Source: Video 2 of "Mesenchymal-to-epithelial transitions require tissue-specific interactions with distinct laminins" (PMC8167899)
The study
The authors use the midgut of Drosophila melanogaster embryos to ask what controls the movement of midgut cells and their change from a mesenchymal to an epithelial state, comparing wild-type embryos with mutants affecting extracellular matrix proteins and secretion.

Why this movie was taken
It is the wild-type example of the recordings used for cell tracking. Nuclei of posterior midgut (PMG) cells carry StingerGFP (greyscale, bright nuclei), expressed with a midgut Gal4 driver; which driver was used here is not stated. In the tracking, two cell types are told apart by nuclear diameter: principal midgut epithelial cells (below 3.5 µm) and interstitial cell precursors (above 5.5 µm). Live multiphoton imaging, 40x lens, 25 °C. One panel, a single z-slice; the tracking itself used several slices 1.5 µm apart. It begins at the initiation of germband retraction, one frame every 2 min. No clock, scale bar or labels are visible, and the embryo's orientation is not stated for this movie.

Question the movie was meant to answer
How do posterior midgut cell nuclei behave over time in a wild-type embryo, individually and relative to their neighbours?

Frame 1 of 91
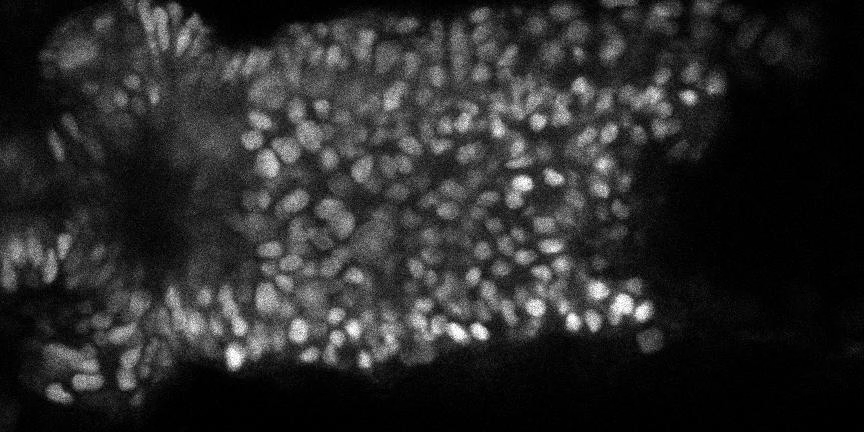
The posterior midgut is a largely mesenchymal collective at this point, and has probably already begun to migrate. From other work, this endodermal primordium invaginates at gastrulation, loses its epithelial organisation, and by stage 11, before germband retraction, uses the visceral mesoderm as its substrate to travel toward the anterior midgut (PMC9281564). Principal midgut epithelial cells (PMECs) move on that mesoderm using integrins and laminin, and repolarise around the time of retraction, while interstitial cell precursors (ICPs) sit further inside, are carried along and insert later. Only nuclei are labelled, so cell shape, mesoderm, matrix and polarity must be inferred.

The midgut cells now form a crowded mass with no ordered epithelial layer or clear lumen in its core, and their nuclei are mostly rounded and irregularly spaced. Both flanks extend past the centre at one end, suggesting the two arms have begun to form around what is probably yolk; this is likely the migration front. Small nuclei crowd the flanks and front, as expected for PMECs, whereas larger, often dimmer nuclei, candidate ICPs, lie mainly inside and toward the rear. Elongated nuclei stand in palisades around a dark space at the opposite end, probably in hindgut epithelium that also expresses the driver.

Tracking can test whether neighbours advance together or exchange places, and whether the two classes move differently.

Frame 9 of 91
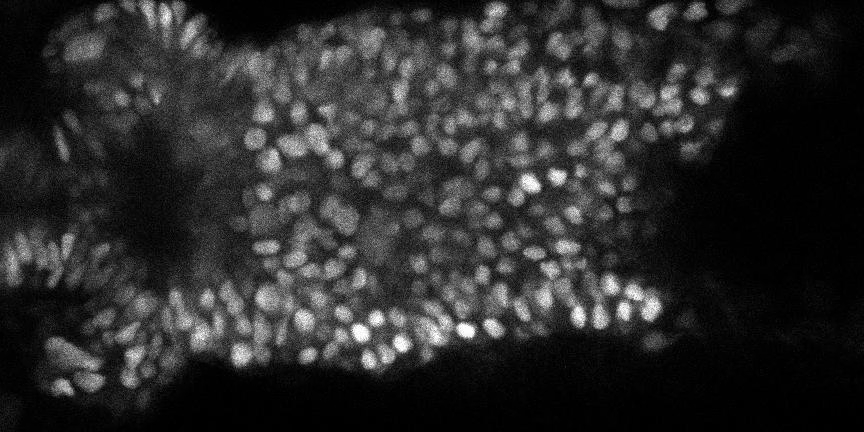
The posterior midgut is advancing briskly, led by its front half, while its rear follows more slowly. Over these 2 minutes, nuclei in both flanks and in the core near the front moved about half to four-fifths of a nuclear diameter forward. Nuclei at the rear margin and in the presumed hindgut palisades moved about a fifth to a quarter, so germband retraction or embryo drift may carry everything a little, but cannot explain the front's extra movement. The front is therefore pulling away from the rear, which suggests stretching, though cells may also be entering or leaving this plane.

Neighbours mostly travel together: the bright inner pair and the row of small nuclei at one flank's tip keep their order, with only small changes in spacing. That fits cohesive collective migration, probably driven by PMECs gripping the visceral mesoderm, with inner cells carried along through cell–cell contacts. The mesoderm is unlabelled, so its own movement could contribute. No epithelial layer has formed in the core.

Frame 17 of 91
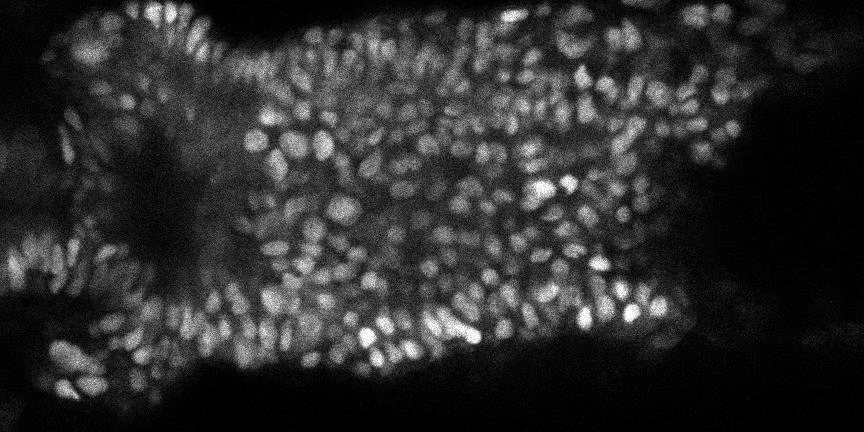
The posterior midgut keeps advancing, but unevenly: one arm is now outpacing the other. Over these 2 minutes, nuclei near the tip of the longer arm moved forward by slightly more than a nuclear diameter and the bright inner pair by about three-quarters, while nuclei in the shorter arm moved only about two-fifths. The core is therefore being sheared as it moves, probably because traction on the visceral mesoderm differs between the arms, although a tilted plane or uneven mesoderm movement could contribute.

Neighbours near the leading tips still mostly keep their order, so cohesion persists, but some inner contacts shift: the bright pair's trailing nucleus now abuts a dimmer one. Deeper in the core, beside the shorter arm, a nucleus brightens abruptly, probably because it has risen into the plane.

The large candidate ICP nuclei at the rear and the presumed hindgut now shift forward by roughly a third to two-fifths, about as much as the shorter arm. Some of the movement is therefore shared by the whole tissue, perhaps through germband retraction, and the shorter arm gains little of its own. No epithelial layer is evident in the core.

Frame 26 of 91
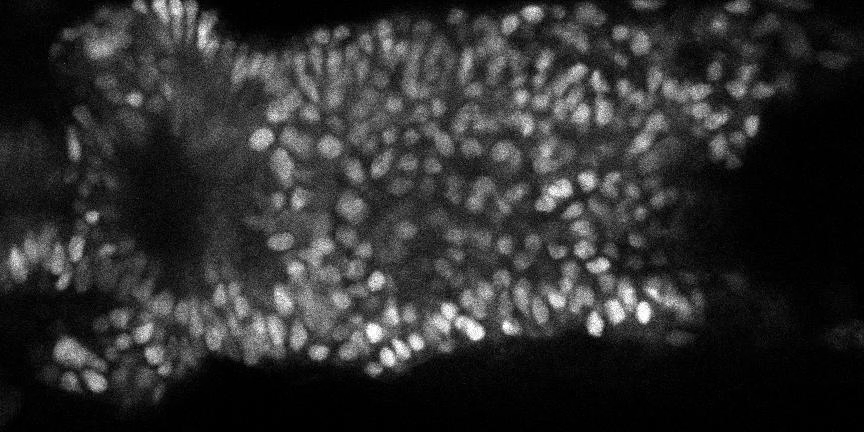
The posterior midgut is lengthening along its migration axis while its front half is sheared internally. Over these 2 minutes, nuclei near the longer arm's tip and the bright inner pair advance a little over one nuclear diameter. Tracked nuclei at the shorter arm's tip cover roughly two-thirds to nine-tenths, and the rear and presumed hindgut about two-fifths. This graded motion fits pulling from the front against a slower rear, added to a forward shift that the whole tissue shares; the mesoderm's own movement remains possible.

The pair and the dimmer nucleus touching it travel as a unit, so that contact has lasted. By contrast, the bright nucleus that appeared in the core beside the shorter arm hardly moves while both the pair and the arm advance relative to it. Cohesion is therefore local, with slippage between groups, probably through adhesions that remodel.

Along the longer arm's flank, some nuclei look more elongated across the migration axis. This may be early columnar alignment or crowding, and the core remains unlayered.

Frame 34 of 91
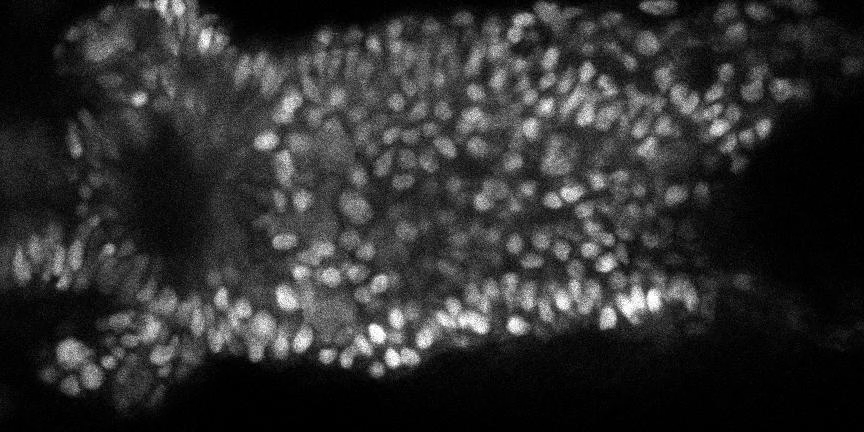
The midgut keeps advancing, but the whole tissue has slowed, and its two arms now move at similar speeds. Over these 2 minutes, nuclei near both tips move forward by roughly six- to seven-tenths of a nuclear diameter, so the shorter arm matches the longer mainly because the longer arm has dropped to about half its previous pace. The rear and presumed hindgut slow too, to a fifth or less. A shared brake, such as a pause in germband retraction or embryo movement, is therefore as likely as a change in traction. Front still outruns rear, so the collective is still stretching.

The bright inner pair keeps its spacing, and its trailing nucleus stays against its dimmer neighbour while those two swing slightly toward the migration axis. This fits local shear without loss of adhesion. The lagging bright core nucleus beside the shorter arm now advances about two-fifths of a diameter, so the slippage there has eased.

At the rear, broad diffuse patches now occupy places where larger nuclei lay. These may be dividing cells whose nuclear GFP has dispersed after envelope breakdown, though a focus shift could look similar and no daughter pair is identifiable. The core remains unlayered.

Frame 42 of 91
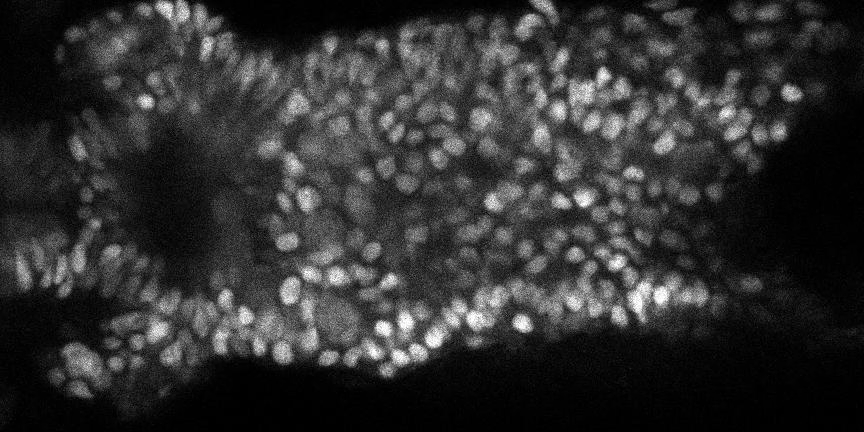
The midgut picks up pace again, and the arms have diverged once more. Over these 2 minutes, nuclei along the longer arm's inner edge move forward by about one nuclear diameter, compared with about six- to seven-tenths near the shorter arm's tip and a fifth to a third at the hindgut and rear. The brief match between the arms did not last, so their relative pace fluctuates over minutes, probably with traction on the mesoderm, and the tissue is still stretching.

Core cells at the front travel with the arms: two neighbouring nuclei there move about eight-tenths to one diameter without changing order. In the inner core, the bright pair's trailing nucleus begins to part from the dimmer one it had been touching, and a gap opens between them, although their cells could still touch. Persistent neighbours can therefore be drawn apart slightly, probably by stretch.

The broad diffuse patch beside the shorter arm's rear flank is still there 2 minutes later, travelling with the tissue. That is short enough for one cell in mitosis, but out-of-focus nuclei or cytoplasmic GFP could also explain it. The core remains unlayered.

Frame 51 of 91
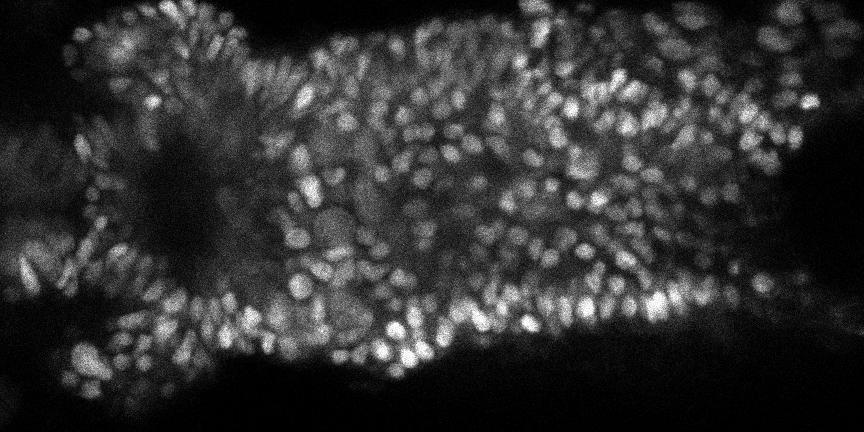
The midgut keeps migrating by stretch, now with a strong forward shift of the whole tissue. Over these 2 minutes, nuclei near the longer arm's tip and the frontmost core pair advance about 1.2–1.3 diameters, and the shorter arm's tip about nine-tenths. The rear and presumed hindgut also shift forward, by roughly four- to six-tenths, as they have in other fast intervals. Front and rear thus speed up together; germband retraction or slight embryo drift may be carrying everything along, so active migration probably explains only part of the front's advance.

Neighbours remain cohesive: the cluster at the longer arm's tip travels with its order intact. The gap between the bright inner nucleus and its dimmer neighbour does not clearly widen, so their separation has stalled.

Along the shorter arm's front half, nuclei now form a more regular row, many elongated across the migration axis. PMECs may be starting to align as columns, though crowding could do the same.

A large, diffuse body beside the longer arm, building for several minutes where two small nuclei lay stacked, is now rounder, and another lies at the rear. Their rounded outlines fit dividing cells or ICPs entering the plane; no daughters are identifiable.

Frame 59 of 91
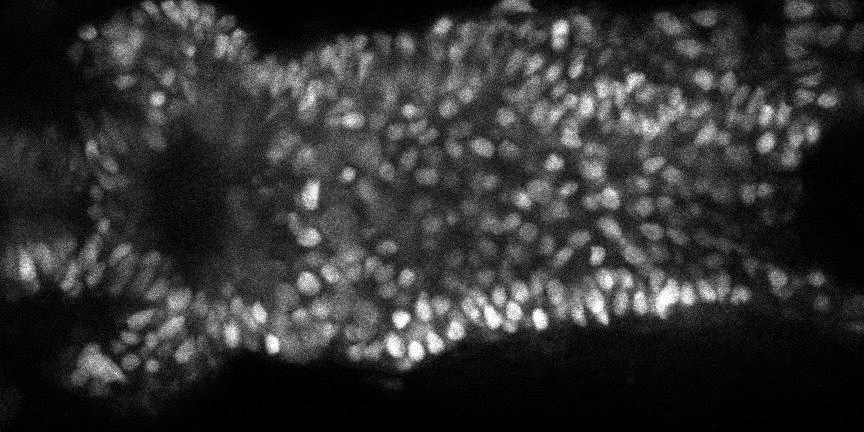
The midgut keeps migrating while its front core is drawn out into oblique strands. Over these 2 minutes, the cluster at the longer arm's tip advances about 1.2 nuclear diameters in largely the same order, and nuclei at the shorter arm's tip about one. The rear shifts by about half, so front-led stretching continues on top of shared movement. Nuclei ahead of the shorter arm's row now show clearly and almost draw level with the longer arm's tip, so that arm may have looked short partly because its tip lay out of this plane.

Between the arms, several core nuclei now form a clearer slanting chain reaching the shorter arm's inner edge, many elongated along it. Their cells are probably under tension from the arm, though active crawling toward it could look the same. Farther into the core, the bright nucleus and its dimmer neighbour touch again, so their parting was brief.

The shorter arm's nuclear row is longer and more even, strengthening the case for PMECs aligning as columns, but nuclei alone cannot show polarity.

Where the large diffuse body lay beside the longer arm, two stacked nuclei now sit. A similar stacked pair lay there before the body formed, so these may be the same nuclei re-emerging as it left the plane, rather than daughters.

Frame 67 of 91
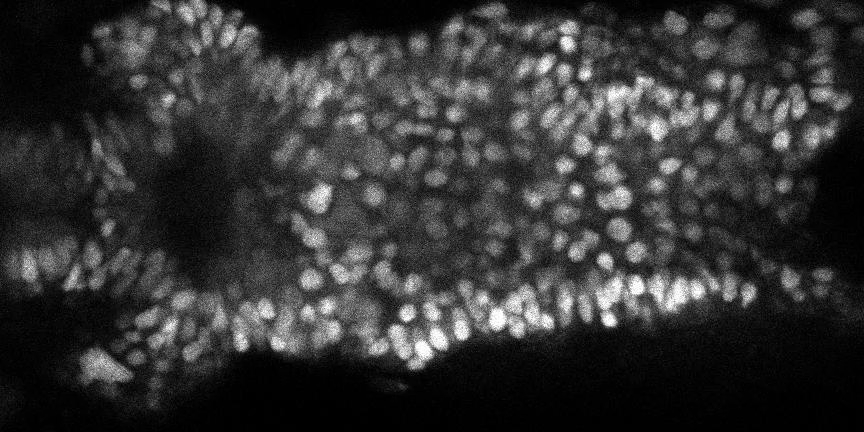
The midgut keeps advancing, but the oblique strand between the arms has relaxed or broken up. Its two clearest nuclei, stretched end to end before, are now round, broader and separate. They also progressed unequally, one by about half a nuclear diameter and its neighbour nearer the shorter arm by less. Lost tension would round them, as would preparation for mitosis, and a focus shift could exaggerate their size. I would now treat that strand as a transient arrangement, not a lasting pull from the arm.

Nuclei at the longer arm's front gain about 0.8 to 1 diameter, those along the shorter arm's leading row only about half, and the rear about a quarter to half, so uneven stretching continues. Cohesion also persists: three core nuclei keep their triangular arrangement while moving nearly as fast as the longer arm.

The shorter arm's row keeps its order and transverse elongation as it travels, so columnar alignment seems compatible with migration. The core remains unlayered.

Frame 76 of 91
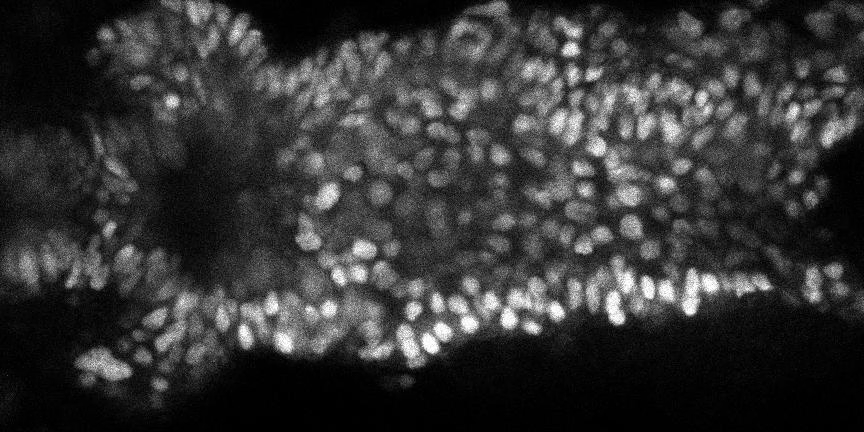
The midgut is still migrating, and its longer arm may now be starting to align as the shorter one did. Along the longer arm's inner edge, several nuclei behind the tip stand side by side, elongated across the migration axis, where they were rounder and more clumped a few minutes earlier. PMECs there may be becoming columnar, though a focus shift could contribute.

At the shorter arm's leading end the row has advanced about one diameter, but its frontmost nuclei now lie along the migration axis, while those behind remain transverse. Cells at the tip are therefore probably stretched or crawling, with columnar alignment trailing them. Spindle-shaped nuclei form a clearer oblique strand from the core toward this tip, again suggesting local tension.

The core triangle persists while moving roughly 0.6–0.9 diameter, and the presumed hindgut barely shifts, so cohesion and stretching continue. The two nuclei that rounded in the previous image remain round and undivided; 2 minutes is too short to rule out mitosis.

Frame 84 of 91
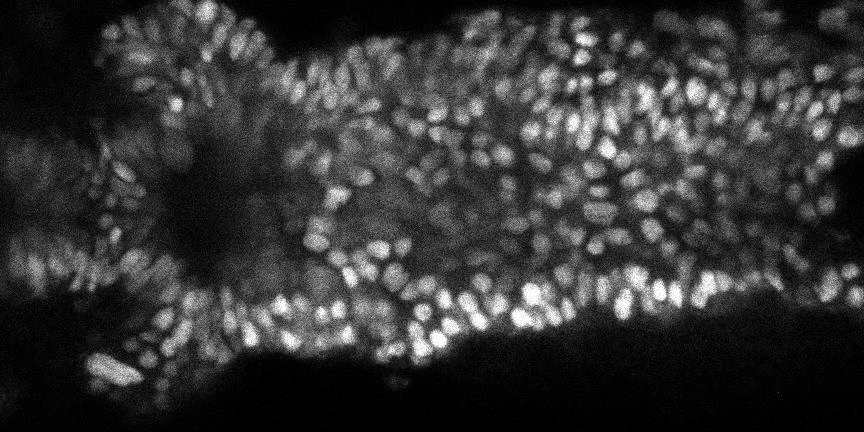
The midgut is still migrating, with the longer arm and the core now moving together and the shorter arm lagging. Over these 2 minutes, nuclei near the longer arm's tip and in the front core both advance about 1.0–1.3 diameters, and the shorter arm's row about six- to seven-tenths. The rear and presumed hindgut also shift by four- to six-tenths, so passive carriage accounts for much of the shorter arm's gain.

That row keeps its order and mostly transverse nuclei, but a stacked pair within it tilts as the inner nucleus outruns the outer. The faster core may be dragging on the inner side of a layer gripping mesoderm, although shifting focus could contribute. Near the tip, the spindle-shaped nucleus moves forward still stretched, consistent with persistent local tension.

The longer arm's nuclei form a ragged band rather than a clean row, but as many or more now stand elongated across the migration axis, so columnar alignment there remains possible. The two rounded core nuclei remain undivided and may simply be ICPs.

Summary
The posterior midgut moves as a cohesive, deformable collective. PMECs probably pull on the visceral mesoderm, which is unlabelled here, while inner cells are carried through cell–cell contacts. The movie holds eleven successive images 2 min apart, each repeated for 8–9 frames, so it covers about 20 min, only the first part of germband retraction.

At 0 min (frame 1) it is a crowded mass with two short arms. The longer arm's front then advances about 0.6–1.3 nuclear diameters per 2 min, about ten in all, while the rear moves about four and the presumed hindgut about three, so the tissue stretches and its core shears. The rear and hindgut move in every interval, and front and rear mostly speed up and slow down together, so passive carriage, perhaps through germband retraction, contributes throughout. The arms match pace only at 6–8 min (frames 26–34), when the whole tissue slows, then diverge by 10 min (frame 42).

Nuclei in the shorter arm, weakly biased across the migration axis from the start, form a regular transverse row from 12 min (frame 51), clearest at 14–16 min (frames 59–67) and still present at 20 min (frame 84). Nuclei ahead of that row come into view and almost draw level with the longer arm by frame 59, so the arm was probably shorter partly because its tip lay out of plane. By the end both arms reach the edge of the field. The core never forms a clear epithelial layer.

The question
The movie answers this partly. Individually, nuclei move persistently forward at speeds that fall from front to rear (frames 1–84), with the longer arm usually faster than the shorter. Relative to neighbours, groups keep their order for several minutes, such as the tip cluster (frames 42–59) and core triangle (frames 59–76). Contacts can loosen and close again within a few minutes, as between a bright inner nucleus and its dimmer neighbour (frames 34–59), and groups slip past one another (frame 26). The shorter arm's nuclei become aligned (frames 51–84).

One slice over 20 min cannot separate neighbour exchange from cells changing depth, and class differences stay unresolved because large nuclei lie mostly inside and rearward. Polarity and mechanism need other markers.

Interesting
1. Columnar-like alignment appears while cells still migrate (frames 51–84) and sharpens within minutes, with a weaker trend in the longer arm (frames 67–84). Epithelial change may therefore overlap with movement, as other work places the start of repolarisation shortly before and during retraction (PMC9281564). The row is convincing, its epithelial nature only moderately so, since crowding could align nuclei. Imaging membranes and junction or polarity proteins alongside the nuclei would test this.

2. The arms differ in pace and alignment. Traction, matrix or mesoderm movement may vary locally, but a tilted plane could mimic this, so my confidence is low to moderate. Full-volume tracking of both arms, relative to labelled mesoderm and hindgut and across embryos, would separate these causes; laser cuts would test for tension.

3. The rear core loses sharp nuclei: large nuclei crowd it in frame 1, but rounded diffuse bodies two to three nuclear diameters wide appear there from about frame 26, and by frame 84 a diffuse zone lies ahead of a thin chain at the rear. Cells may be dividing with their nuclear GFP dispersed, or moving out of the plane, perhaps before a cavity forms. Confidence is low, because a focus shift would look similar and no daughters are identifiable. Following these cells in 3D with a chromatin or membrane marker would show which.

